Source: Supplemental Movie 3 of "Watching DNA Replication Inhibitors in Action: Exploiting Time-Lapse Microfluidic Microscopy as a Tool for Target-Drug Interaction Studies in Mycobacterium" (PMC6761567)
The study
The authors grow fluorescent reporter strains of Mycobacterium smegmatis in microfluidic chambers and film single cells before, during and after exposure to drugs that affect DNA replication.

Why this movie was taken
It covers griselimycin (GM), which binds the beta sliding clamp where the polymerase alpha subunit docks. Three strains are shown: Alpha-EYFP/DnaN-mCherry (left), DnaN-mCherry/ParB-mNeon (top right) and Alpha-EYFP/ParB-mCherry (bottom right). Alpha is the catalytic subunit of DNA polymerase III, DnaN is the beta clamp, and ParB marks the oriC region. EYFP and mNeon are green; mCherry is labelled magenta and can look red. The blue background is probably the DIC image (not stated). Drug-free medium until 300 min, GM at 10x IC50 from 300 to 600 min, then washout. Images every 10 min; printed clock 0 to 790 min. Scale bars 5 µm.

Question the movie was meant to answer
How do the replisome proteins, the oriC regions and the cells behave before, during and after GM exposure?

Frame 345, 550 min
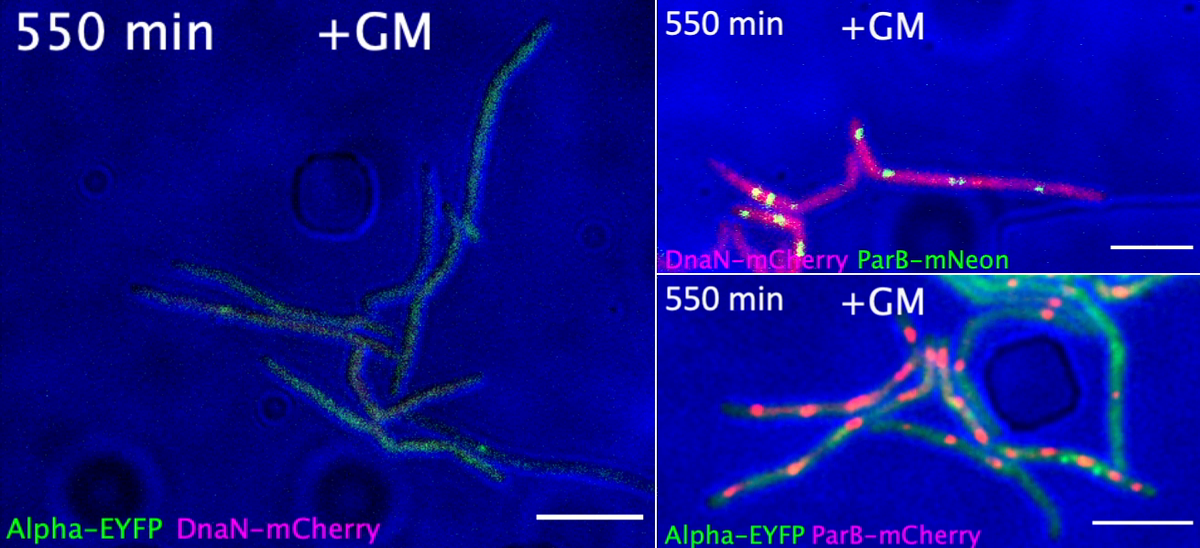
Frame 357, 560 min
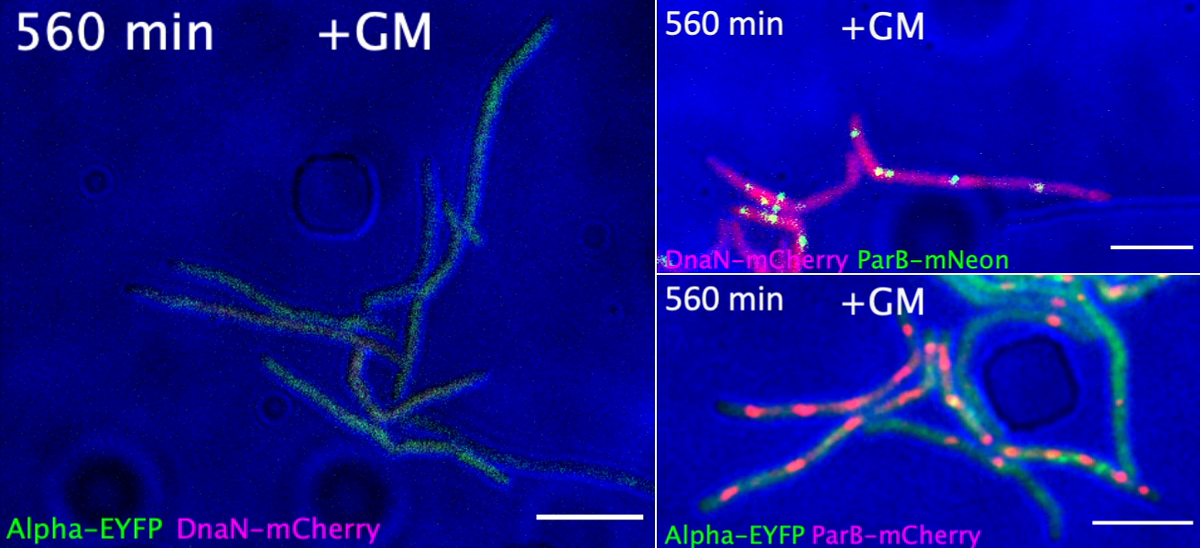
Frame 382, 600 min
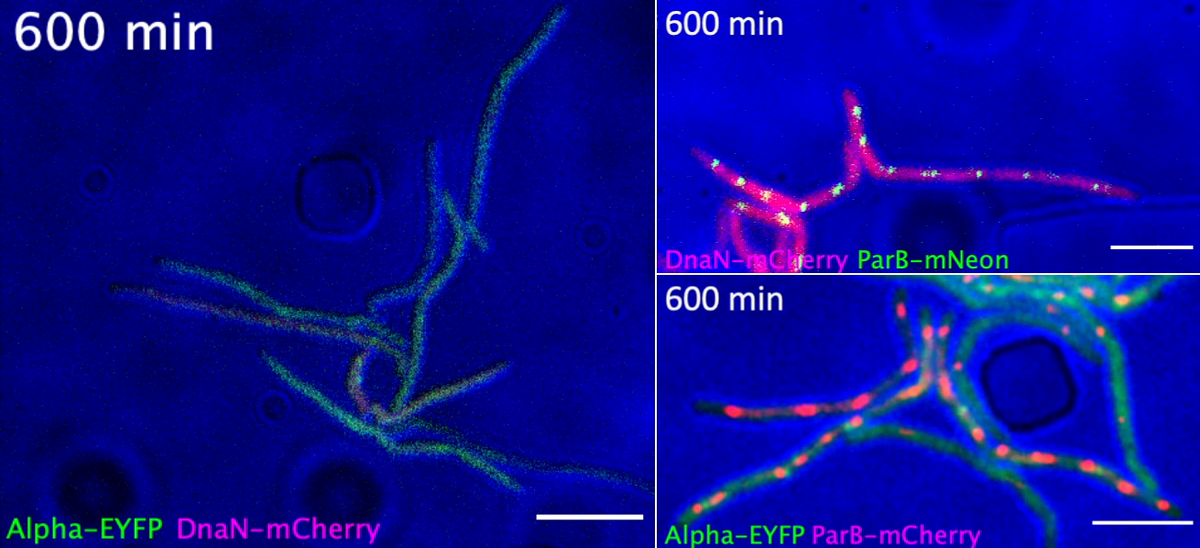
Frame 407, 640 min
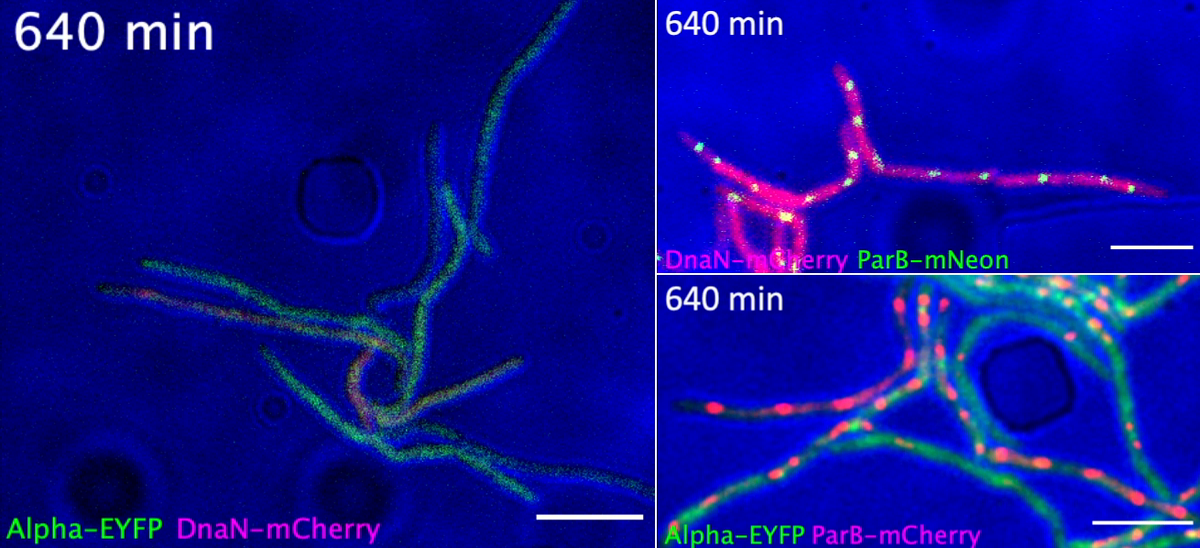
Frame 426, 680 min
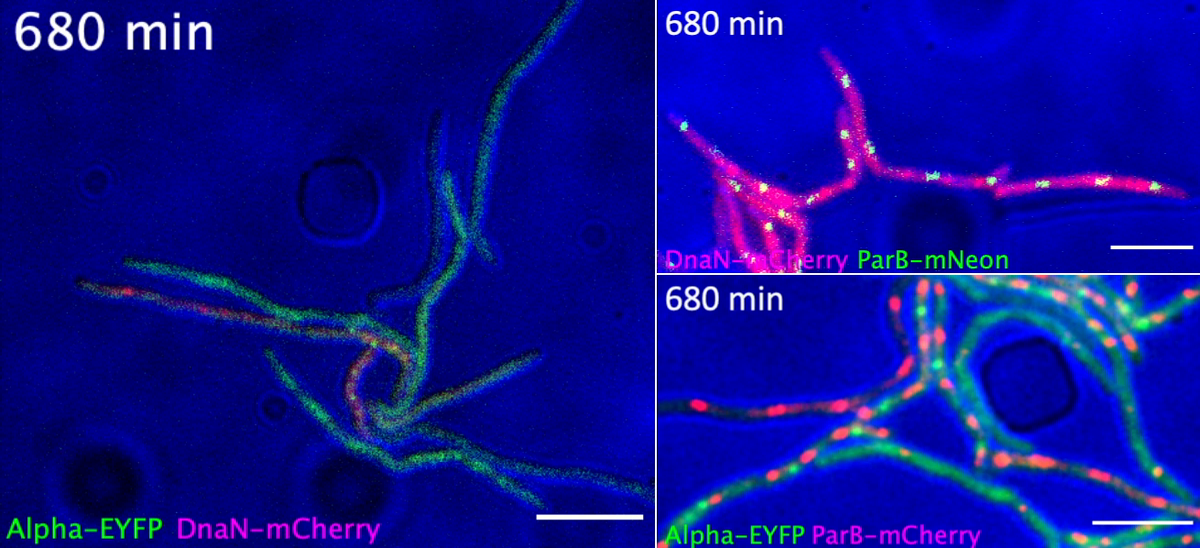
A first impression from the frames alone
Alpha level and origin number diverge in opposite directions between related cells. Seen: from about 520 min the outer cell gains a row of bright ParB foci while its alpha fades to almost nothing. Its long lower relative and the cell beside the pillar stay alpha-rich with few ParB foci until around washout. Known: parB lies close to oriC, while dnaE1, which encodes alpha, lies far from it in M. smegmatis. Inference: if griselimycin lets origin regions be copied but stops forks before they reach dnaE1, growth would dilute alpha while ParB keeps pace. Alpha loss would then report truncated replication in single cells, rather than simple dilution of a protein no longer made. This assumes both tags are at their native loci. Only a few cells show it.

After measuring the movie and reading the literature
One drug-treated filament grows while its polymerase fades
During treatment with a drug that disables the DNA-copying clamp, one of five measured bacterial cells kept growing and kept its replication origins while its tagged DNA polymerase faded to near the detection floor, but two other origin-rich cells kept or regained theirs, so origin number alone does not explain the loss.

The decisive tests, a ter-side locus marker and ori-to-ter copy number, cannot be run on this movie, so the proposed cause is untested. What can be checked is the pattern.

When griselimycin separates the polymerase from its clamp, M. smegmatis filaments keep elongating and can repeatedly duplicate their origin regions. The source paper reports this and proposes abortive replication. The candidate adds that alpha and origin number move in opposite directions between related cells.

Half of it is real, in one of five measured cells. An outer filament fades selectively: its alpha matched its neighbours' until about 540 min, then fell to 0.60 of theirs at washout and 0.16 at the end. Neighbours in the same frames did not fade. The filament lengthened from 11.0 to 16.5 um between 500 and 640 min, so it was not simply dead.

The opposite movement is not established. The fading filament had several ParB foci by 420-460 min, five or six by 480-520, and stayed there as alpha fell, although a looser threshold finds seven or eight late on. The filament beside it went from two foci to six and kept its alpha; another origin-rich cell dimmed and recovered. Two origin-poor cells were alpha-rich, as claimed. The five-cell correlation runs from +0.6 to -0.9 depending on time and measure. Total red rose most in the fading cell, which favours the claim, but red is saturated in foci.

The dosage idea also predicts that cells rich in DnaN, another origin-near product, should be alpha-poor. Across ten Alpha/DnaN segments the correlation is +0.56 and +0.22; one DnaN-rich segment gained alpha and another was alpha-poor. HupB and DnaN show +0.14 across eight segments. These are weak tests, and DnaN may be regulated otherwise.

The likeliest account is that net alpha production fell strongly in this filament and growth diluted the rest. Allowing for a guessed black level, total alpha fell 14-24% from 500 to 640 min; with no allowance it fell 38%, which dilution alone would not give. Turnover, chromosome damage, loss of dnaE1 and chance expression all remain. The fusions replace the native genes, but an unreplicated gene copy should still be expressed.

The paper does not describe the fading. Fig. 4C shows another cell with weak, diffuse alpha and many ParB foci, unquantified. In pneumococcus, a response first credited to origin-near dosage did not follow ori/ter. What is new is one measured cell, whose cause is unknown.

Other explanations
The causes below can underlie, or compete with, reduced production, so the figures overlap.
1. Ori-to-dnaE1 dosage imbalance from truncated replication (the reader's reading), about 15-20%. For: fusions replace the native genes; alpha is Msmeg_3178 and dnaN Msmeg_0001, and the gene number places dnaE1 roughly opposite the origin (inference); the paper infers abortive oriC rounds; alpha versus mean red is -0.9 at two times; total red rises most in O. Against: 2 of 3 origin-rich cells keep or regain alpha; foci in O plateau at the middle threshold; no inverse relation in the Alpha/DnaN or HupB/DnaN panels; an unreplicated gene copy should still be expressed. Deciding test (marker frequency or a moved reporter) cannot be run here.
2. Loss or breakage of the ter side, or inheritance of origin fragments without dnaE1, about 15%. For: would give single-cell loss; the paper raises fragmentation. Against: foci persist and stay spaced. Untested: no DNA marker in this strain.
3. Active degradation or damage-regulated expression of alpha, about 20%. For: the fast early fall and the loss of total alpha with no offset. Against: nothing direct. Untested.
4. Dying or leaking cell, about 10%. For: filament C in the left panel is low in both proteins; the paper reports growth-arrested cells with dispersed HupB. Against: O elongates for more than 100 min while fading.
5. Display, bleaching or focus artefact alone, about 5%. Against: same-frame neighbours. Clipping does exaggerate the size.

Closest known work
Nearest: PMC6761567 (source, opened, read in large part): same drug, strain and movie; already reports multiplied oriC and abortive replication and suggests raised dosage of oriC-near gyrase genes. Left as new: only the measured alpha fade in one growing filament and its contrast with a neighbour.
PMC8394987 (opened): in pneumococcus replication inhibition raises ori/ter, and a response first credited to origin-near dosage did not follow ori/ter. Same idea and same warning; differs in organism, drug and being bulk.
PMC11237743 (opened in passages): DnaE1-mScarlet in M. smegmatis; no griselimycin in the passages found, no loss of level.
PMC10817943 (opened in passages): clamp-binding mycoplanecins; no single-cell levels in those passages.
PMC5712128 and PMC7191768 (search abstracts only): gene position and dosage effects.

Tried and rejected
Alpha versus origin number as a general inverse relation: not supported (2 of 3 origin-rich cells keep or regain alpha; middle-threshold plateau in O; two other panels), but not refuted, given -0.9 at two times on five cells. Global fading: rejected by the same-frame ratio. Early death: disfavoured by elongation and focus movement. Precise dilution test: not possible, green black level clipped. Early traces of O left out its upper arm and were replaced. Lineage was not traced to the founding division, so L2 is a neighbour and presumed relative.

